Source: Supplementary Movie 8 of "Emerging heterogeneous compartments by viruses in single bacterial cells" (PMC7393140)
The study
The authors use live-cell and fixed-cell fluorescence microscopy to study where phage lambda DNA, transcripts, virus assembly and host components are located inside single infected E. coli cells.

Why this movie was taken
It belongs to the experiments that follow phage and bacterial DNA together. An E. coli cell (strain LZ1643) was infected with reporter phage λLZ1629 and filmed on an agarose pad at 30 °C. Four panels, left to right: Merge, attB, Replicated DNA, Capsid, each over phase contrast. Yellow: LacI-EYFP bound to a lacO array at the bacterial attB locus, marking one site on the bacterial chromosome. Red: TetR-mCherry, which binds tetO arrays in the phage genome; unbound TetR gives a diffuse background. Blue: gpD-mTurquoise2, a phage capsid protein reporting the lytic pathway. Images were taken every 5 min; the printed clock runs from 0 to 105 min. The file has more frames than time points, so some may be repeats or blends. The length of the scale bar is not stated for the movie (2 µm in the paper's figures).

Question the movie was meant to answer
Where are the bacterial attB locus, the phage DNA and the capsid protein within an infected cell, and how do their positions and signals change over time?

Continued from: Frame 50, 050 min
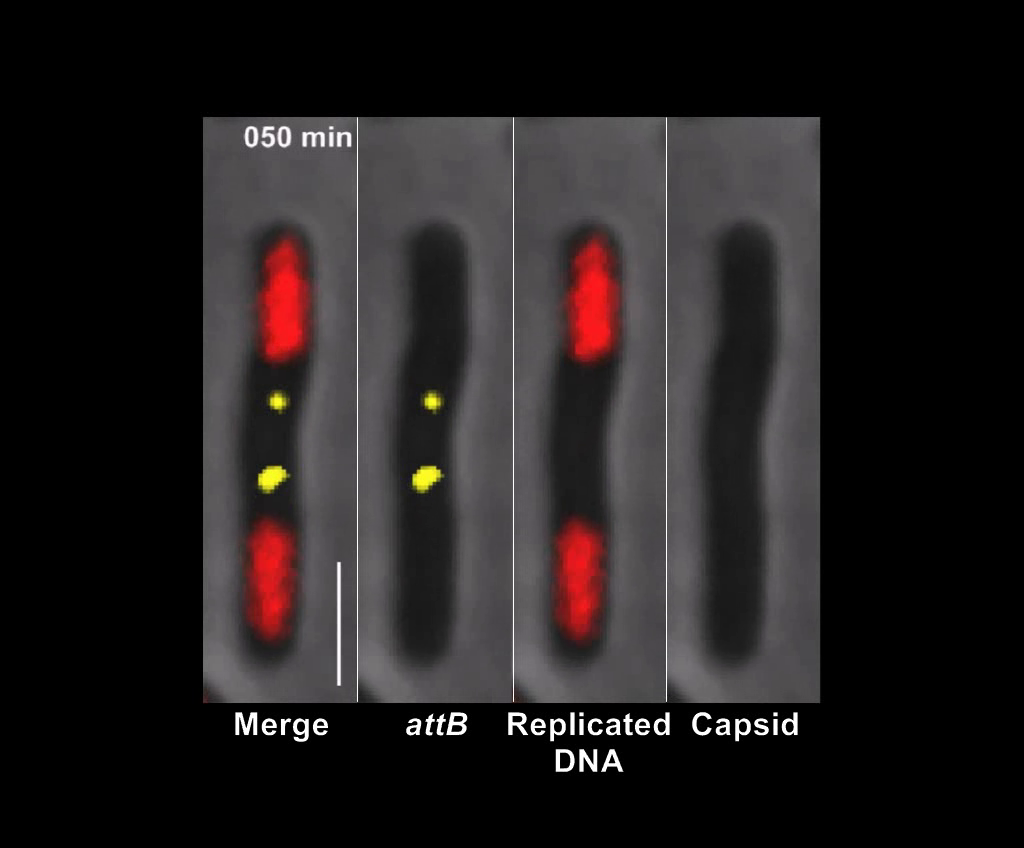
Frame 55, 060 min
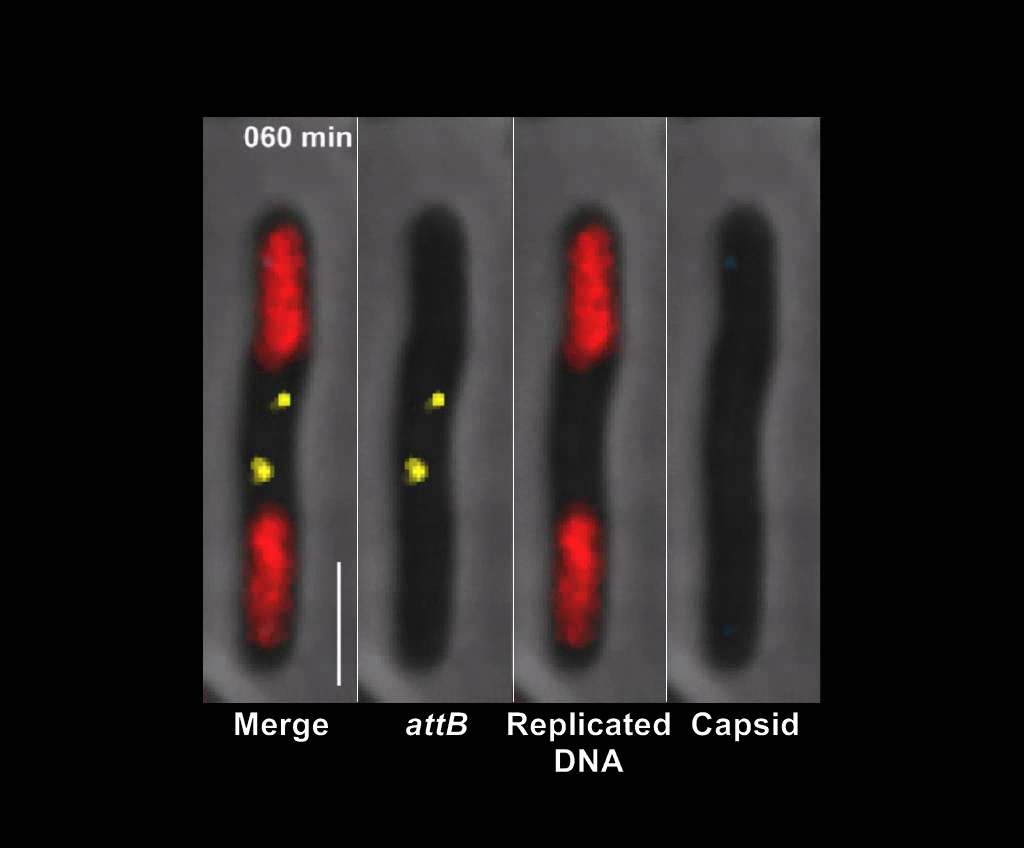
The phage now shows its first sign of late gene expression, suggesting that it has entered the lytic pathway. After none at 55 min, capsid protein appears at 60 min as two very faint spots, one in the poleward part of each TetR cluster. Because gpD binds heads as they fill with DNA, local assembly beside the replicated genomes is plausible. Small patches of gpD or noise remain possible until the spots strengthen, and fluorophore maturation means synthesis probably began earlier.

Both phage DNA compartments lengthen by roughly 15%, against about 5% for the cell, and now encroach on the central region, which shortens. The attB loci stay between them and draw only slightly closer, so host DNA still has not joined the phage sites. The larger attB focus switches to the other locus at 55 min and back at 60 min, weakening the idea of a persistent sister pair in one focus and favouring movement through focus.

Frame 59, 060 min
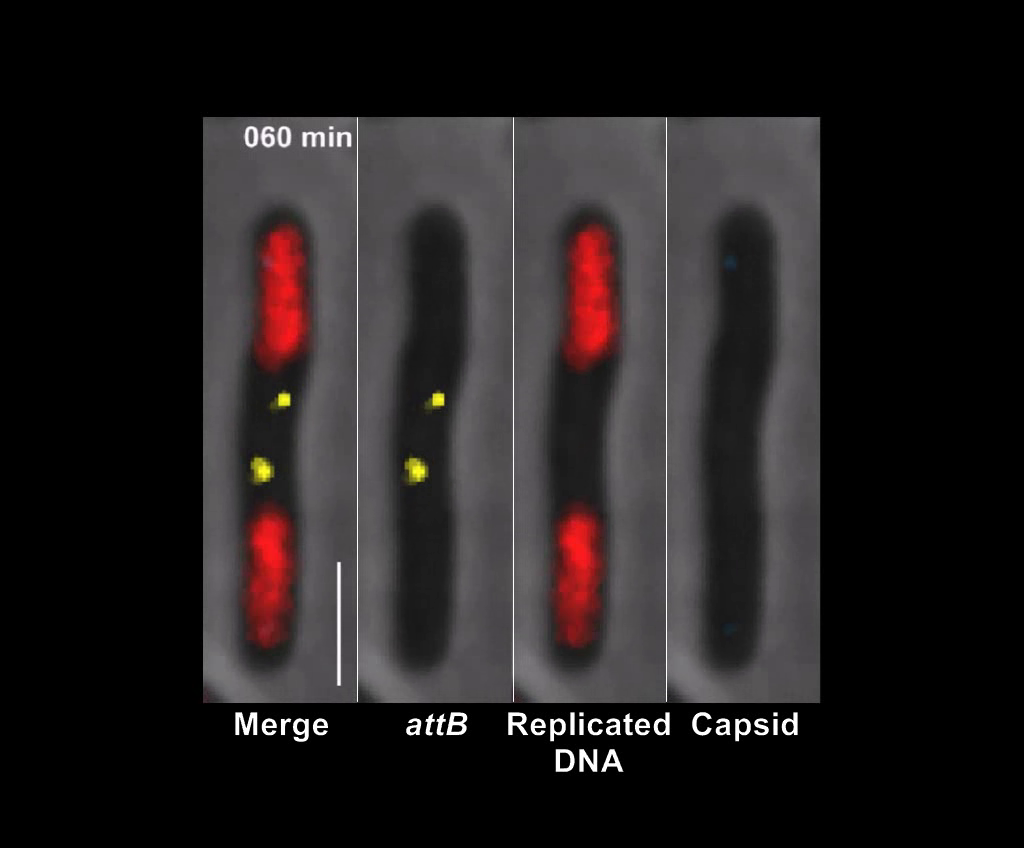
The infected cell has not visibly changed, because the clock still reads 60 min and this is the same time point held on screen. The persistence of the two capsid spots is therefore not independent confirmation that they are real, and the unchanged attB spacing does not show that host DNA has stopped moving.

The spots do sit differently within the phage DNA: one lies at the side of its TetR cluster near the cell envelope, the other within the dimmer poleward end of its cluster. Heads might be assembling where phage DNA is less dense, but two faint spots at one time point cannot establish that, and neither spot is near attB. If late expression is under way, gpD should be brighter or present at more sites at 65 min; if the spots are noise, they should vanish or reappear elsewhere.

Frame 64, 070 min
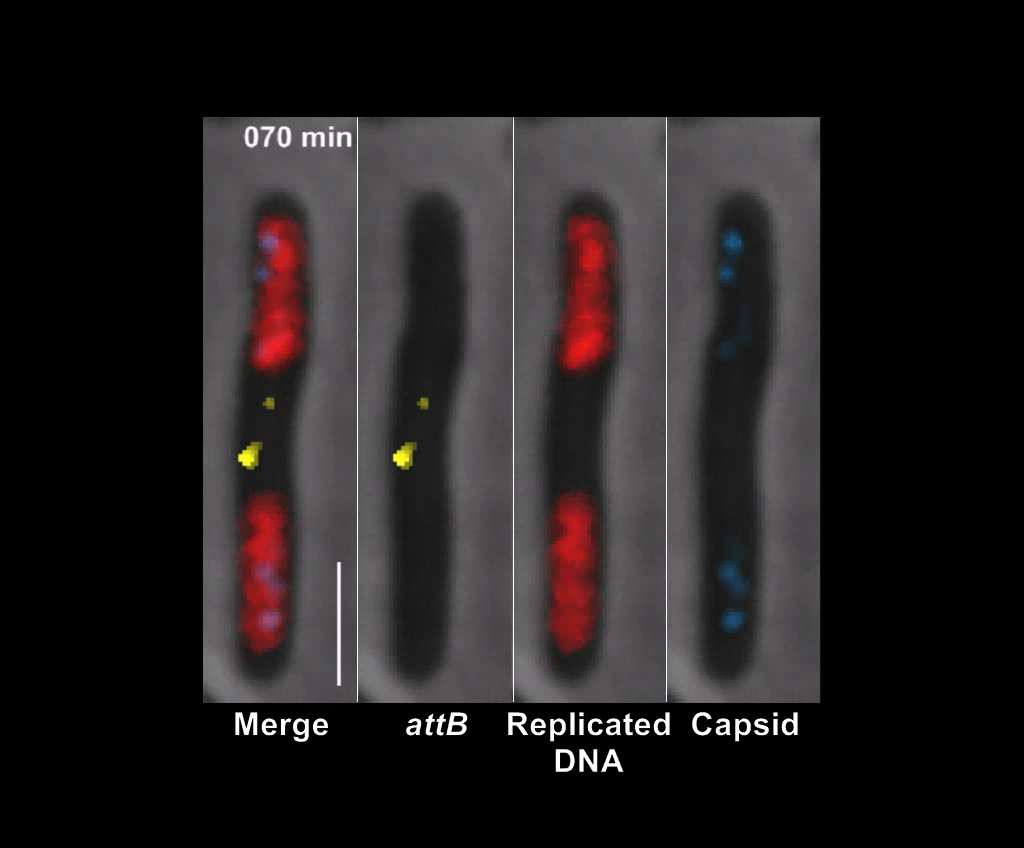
The phage is now clearly in the lytic pathway, making capsid protein at several sites inside both DNA compartments. The two faint gpD spots brighten by 65 min, with a weaker one joining each cluster, and by 70 min each compartment holds several foci. That progression makes noise an unlikely explanation for the first spots. In earlier work on the same reporter, gpD foci in lytic cells were suggested to be centres of phage assembly (PMC5303824). Each focus could be one head or an unresolved group, but none lies in the central region with attB, so assembly appears confined to where phage genomes are concentrated.

The TetR clusters become patchier, and the brightest gpD focus sits beside a dense DNA patch. Heads may displace DNA locally, or packaging may strip TetR from genomes, but other foci overlap TetR, so exclusion is not general.

Both clusters still lengthen while the cell grows about 5%, and they shorten the TetR-free region between them by roughly an eighth. The attB pair separates slightly at 65 min, then closes by about a quarter, each locus keeping much the same distance from its neighbouring compartment. This fits a host chromosome being squeezed inward by expanding phage DNA, though no force is measured. One attB focus dims sharply at 70 min after both looked alike, more likely from defocus than loss of the locus.

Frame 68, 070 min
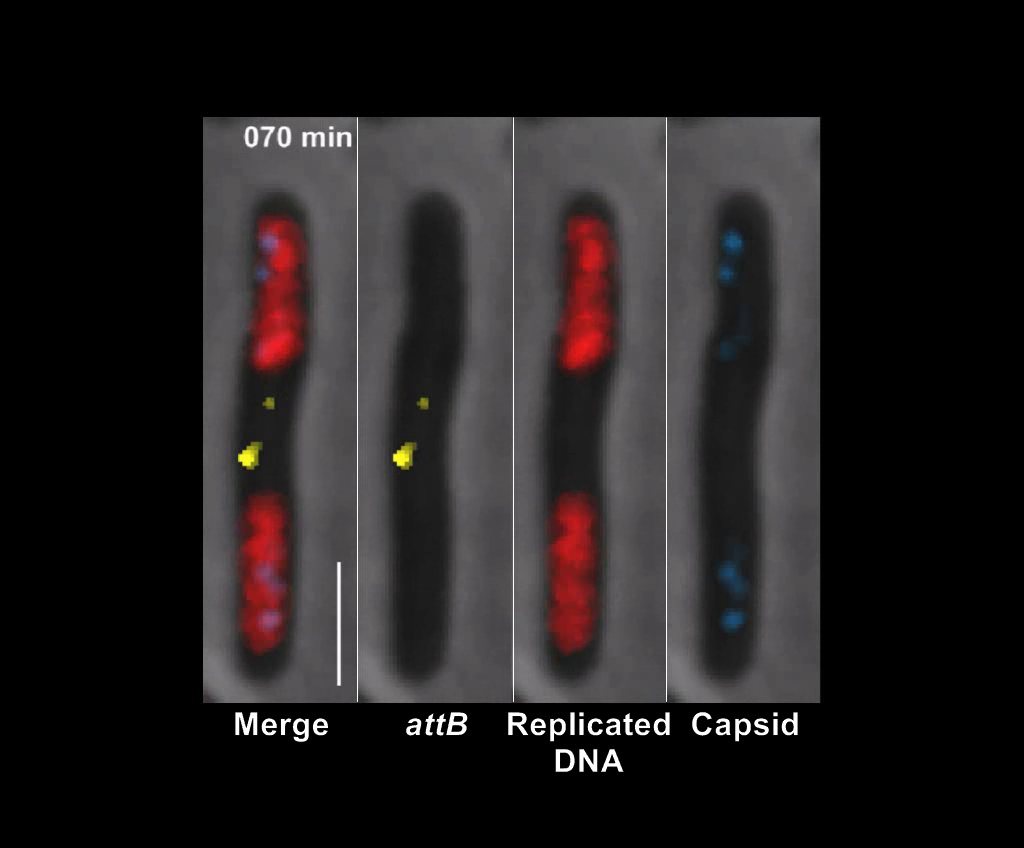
The infected cell has not visibly changed, because the clock still reads 70 min and this is the same time point held on screen. The steady gpD foci therefore do not show that heads are anchored, and the unchanged TetR clusters do not show that phage replication has stopped.

Within this time point, capsid protein does not simply follow phage DNA density. In one compartment, the densest TetR patch faces mid-cell and carries only a faint gpD spot, while the two brighter gpD foci lie toward the pole along one side of the cluster. In the other, the main foci sit within moderately dense TetR signal in the poleward half. Assembly probably depends on more than the number of genomes nearby, perhaps on where late proteins accumulate or where there is room for heads, although TetR density is an imperfect count of genomes. If assembly is spreading, the 75 min image should show more or brighter gpD foci.

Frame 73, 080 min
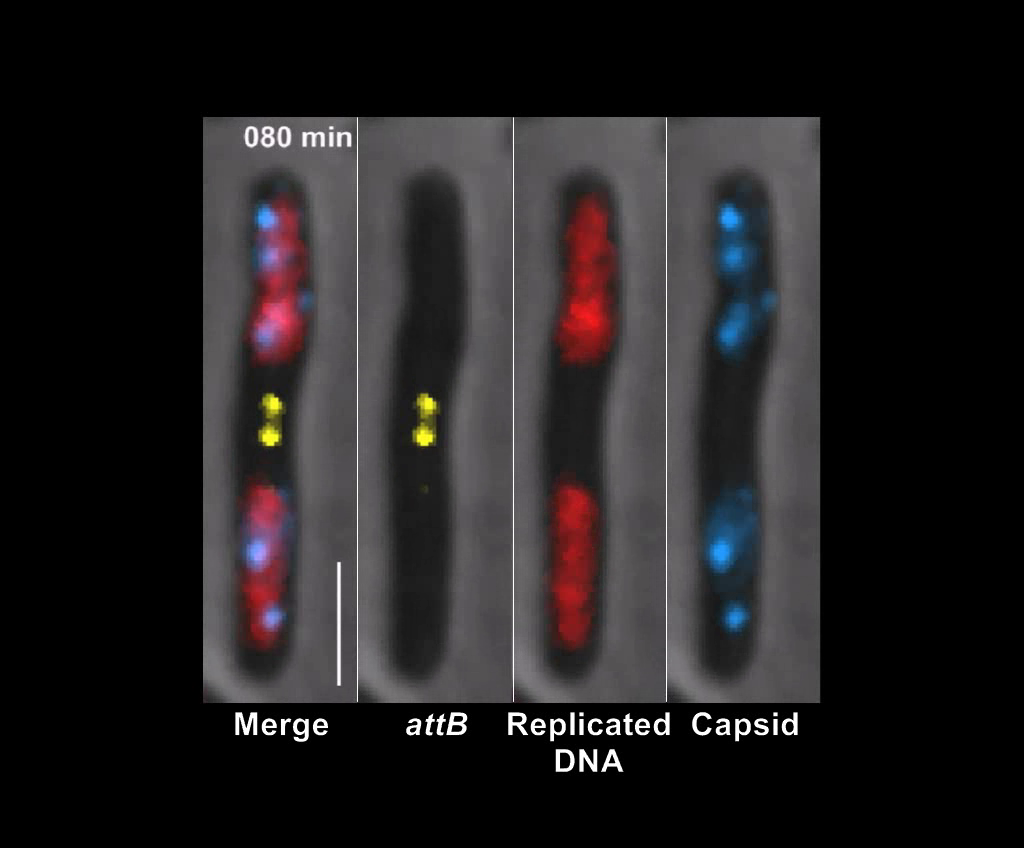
The phage is stepping up lytic production, with capsid protein accumulating throughout both DNA compartments. As predicted, gpD foci brighten at 75 min and more strongly by 80 min, joined by hazier signal that may be unassembled gpD or heads out of focus. The dense mid-cell-facing TetR patch, which had only a faint gpD spot, now carries a strong one, so dense phage DNA delayed accumulation there at most. In that compartment's poleward half, gpD lies along one side and TetR along the other, consistent with local displacement of DNA by heads or genome packaging. A small new gpD focus at the cell edge suggests some protein reaches the compartment's margin.

Expansion of the compartments slows sharply: the TetR clusters lengthen by only a few per cent, close to the cell's own 4%. The attB pair stays between them without capsid signal, but its spacing drops by about 40%, mostly after 75 min, when the TetR-free region hardly narrows. Both loci have pulled inward from the cluster edges, so this last closing needs more than axial advance of the visible clusters; host DNA compacting under crowding, or chance motion, could account for it. The dimmed attB focus recovers, supporting defocus over locus loss.

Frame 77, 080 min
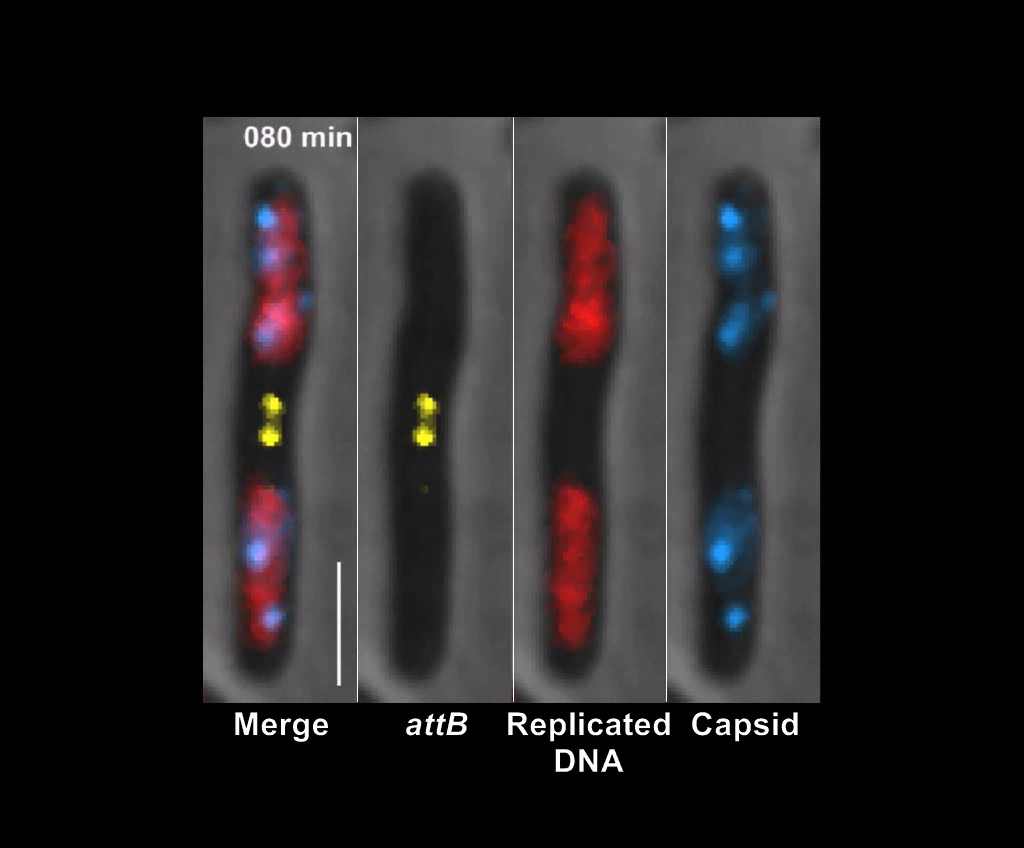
The infected cell has not visibly changed, because the clock still reads 80 min and this is the same time point held on screen. The close attB pair and the fixed gpD foci therefore tell us nothing more about chromosome motion or the pace of assembly.

The hazier gpD signal does deserve a second look. It stays inside and along the edges of the phage compartments and is not detectable around attB. A small, freely diffusing protein should spread through the cytoplasm within seconds, so I now doubt my suggestion that the haze is mainly unassembled gpD. It more likely comes from gpD held on heads that are out of focus, moving or too close together to resolve, although the display could hide a weak soluble pool. If heads are retained near the genomes they package, the central region should remain free of gpD at 85 min even as the foci brighten.

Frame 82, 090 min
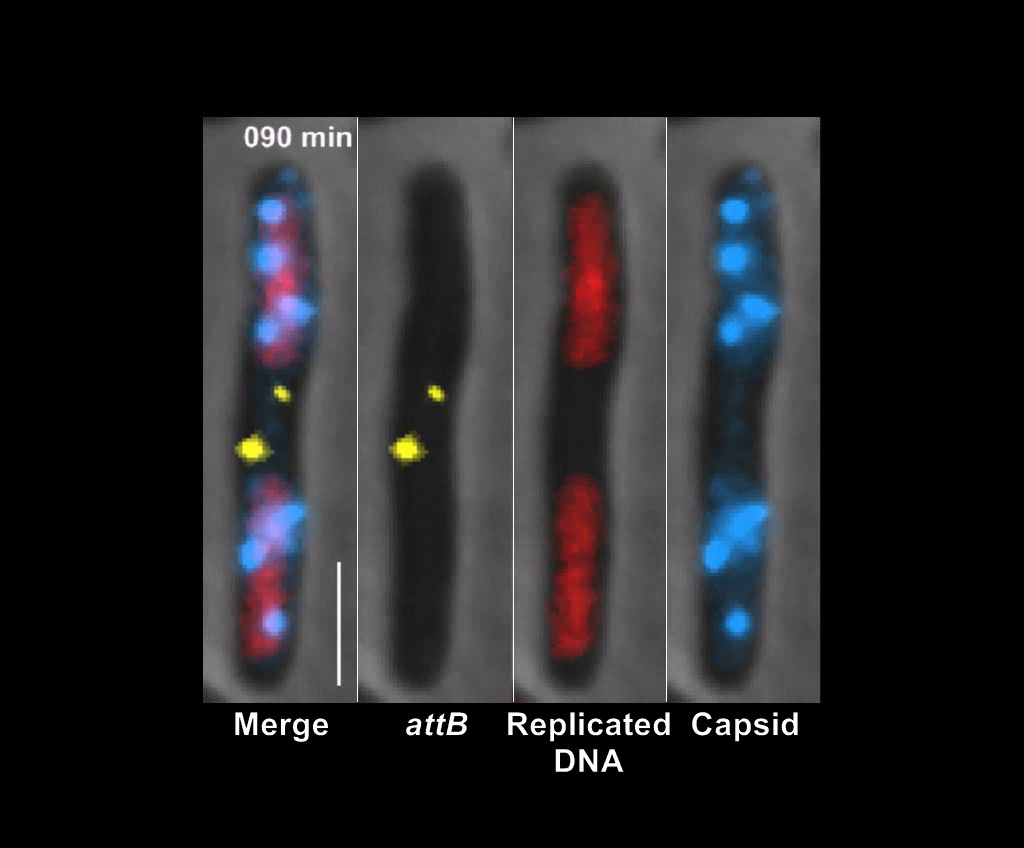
The phage is now producing capsid protein faster than its visible DNA compartments expand, continuing a shift from genome amplification toward assembly. gpD foci enlarge modestly by 85 min and strongly by 90 min. The small focus at the cell edge becomes prominent, and in the other compartment gpD forms an oblique band across the cell. The dense TetR patch facing mid-cell dims and narrows as gpD builds up beside it. Genomes may be losing TetR as they are packaged, or heads may be displacing DNA. One TetR cluster barely lengthens and the other gains just under a tenth, while the cell grows about 3%.

The middle of the central region is still free of gpD at 85 min, as I predicted, with only a trace just beyond the edge of one compartment. Faint gpD signal crosses it by 90 min: some soluble protein or escaped heads probably spread there, though most gpD remains with phage DNA. The attB pair separates slightly at 85 min, then by 90 min reaches about twice its 80 min spacing, one locus approaching the envelope. The pair reopens while the TetR-free region stays narrow, so its tightest closing was transient and host DNA remains mobile. The cell has not lysed.

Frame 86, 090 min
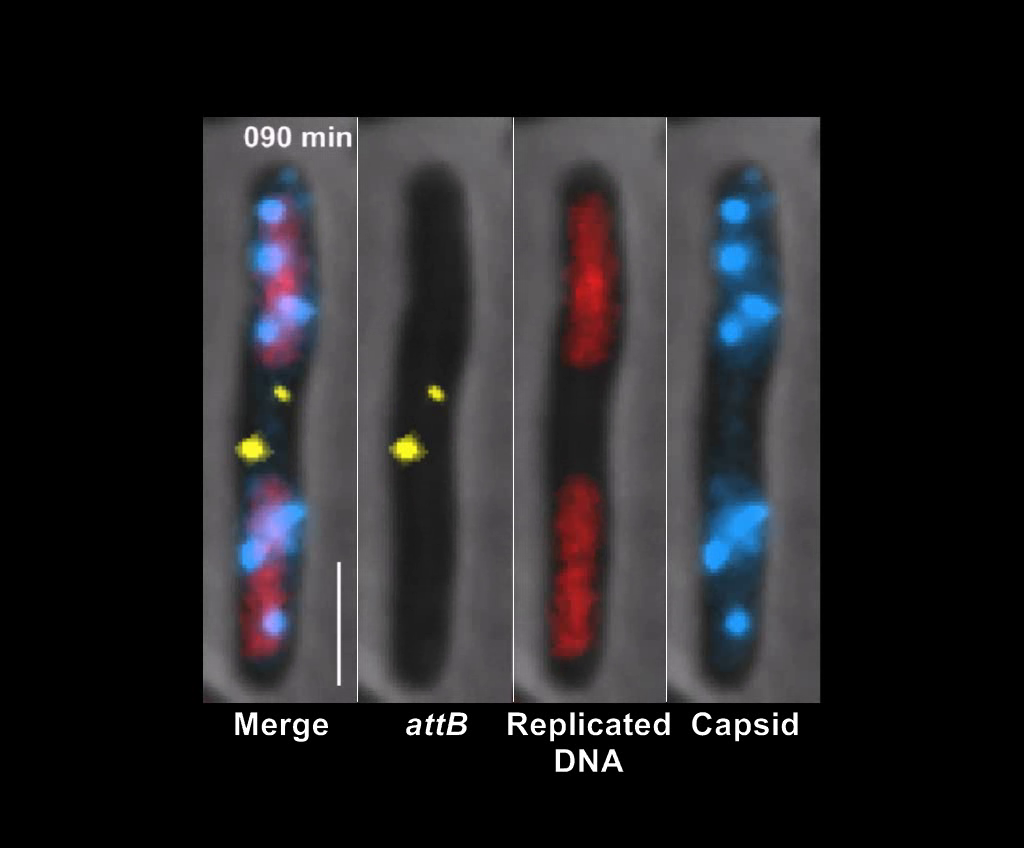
The infected cell has not visibly changed, because the clock still reads 90 min and this is the same time point held on screen. The unchanged attB spacing and gpD foci therefore say nothing about chromosome motion, assembly rate or how close the cell is to lysis.

Within this time point, gpD extends beyond the detectable phage DNA. A faint gpD spot sits in one cell pole past the end of the TetR cluster, and weak, slightly uneven gpD signal crosses the central region, where TetR is undetectable. These could be filled heads that have left the compartments, since packaged DNA should be inaccessible to TetR, or gpD not bound to heads. The unevenness slightly favours particles, but the signal is too weak to decide. If filled heads are escaping, the 95 min image should show more discrete gpD spots outside the TetR clusters; soluble protein should instead give a smoother rise.

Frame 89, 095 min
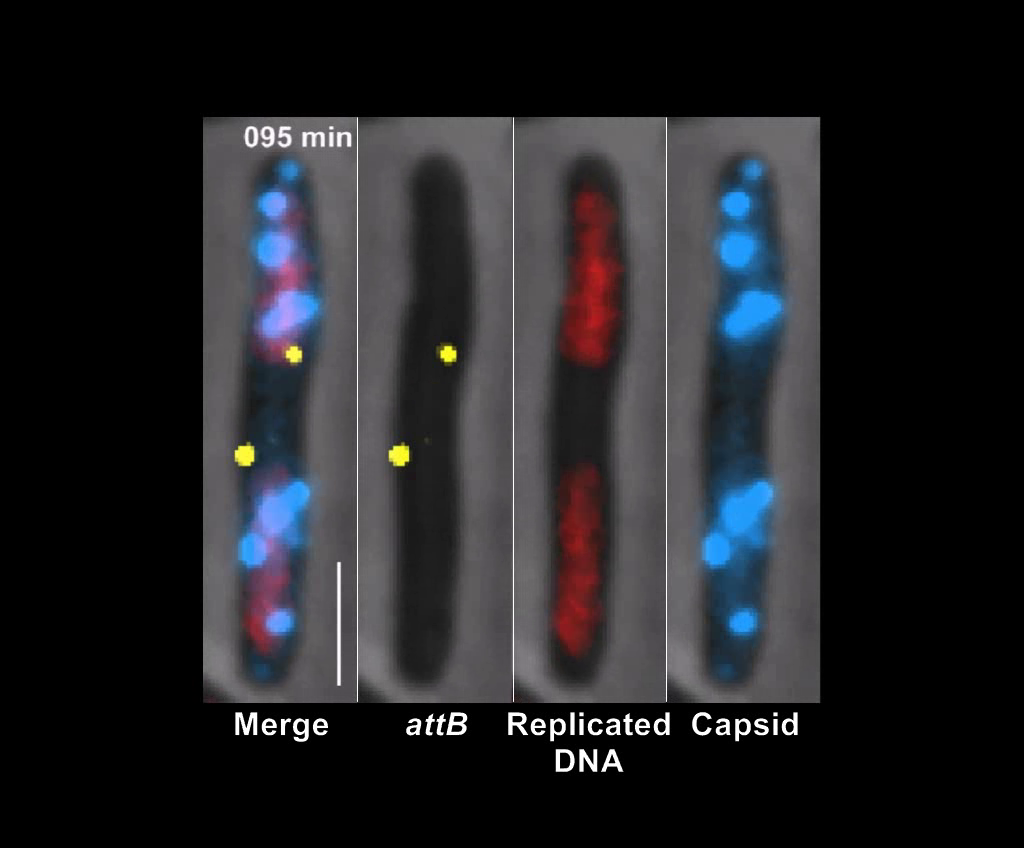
The phage is still making capsid protein, and some of it now collects at the cell poles beyond the detectable phage DNA. The faint polar gpD spot brightens clearly and another appears at the opposite pole, as predicted if filled heads are leaving the compartments. The central region also gains weak, mostly diffuse gpD, so a soluble pool is probably rising too. Unexpanded empty heads should not bind much gpD, but aggregates could also settle at the poles. Two neighbouring gpD foci merge into an oblique band like that in the other compartment.

Both TetR clusters dim, the compartment that already held an oblique gpD band more strongly, and they lengthen by only a few per cent while the cell grows 1%. Packaging may be removing TetR-bound genomes, though bleaching or dilution remains possible.

The attB pair spreads by about 80%, mainly because one locus moves to overlap the edge of a phage compartment. This is its first such contact; projection or chance motion could explain it. Earlier work on lambda-infected cells also saw brief contacts of this kind in lytic cells and allowed random collision or an imaging artefact as the cause (PMC5300877). The cell remains intact.

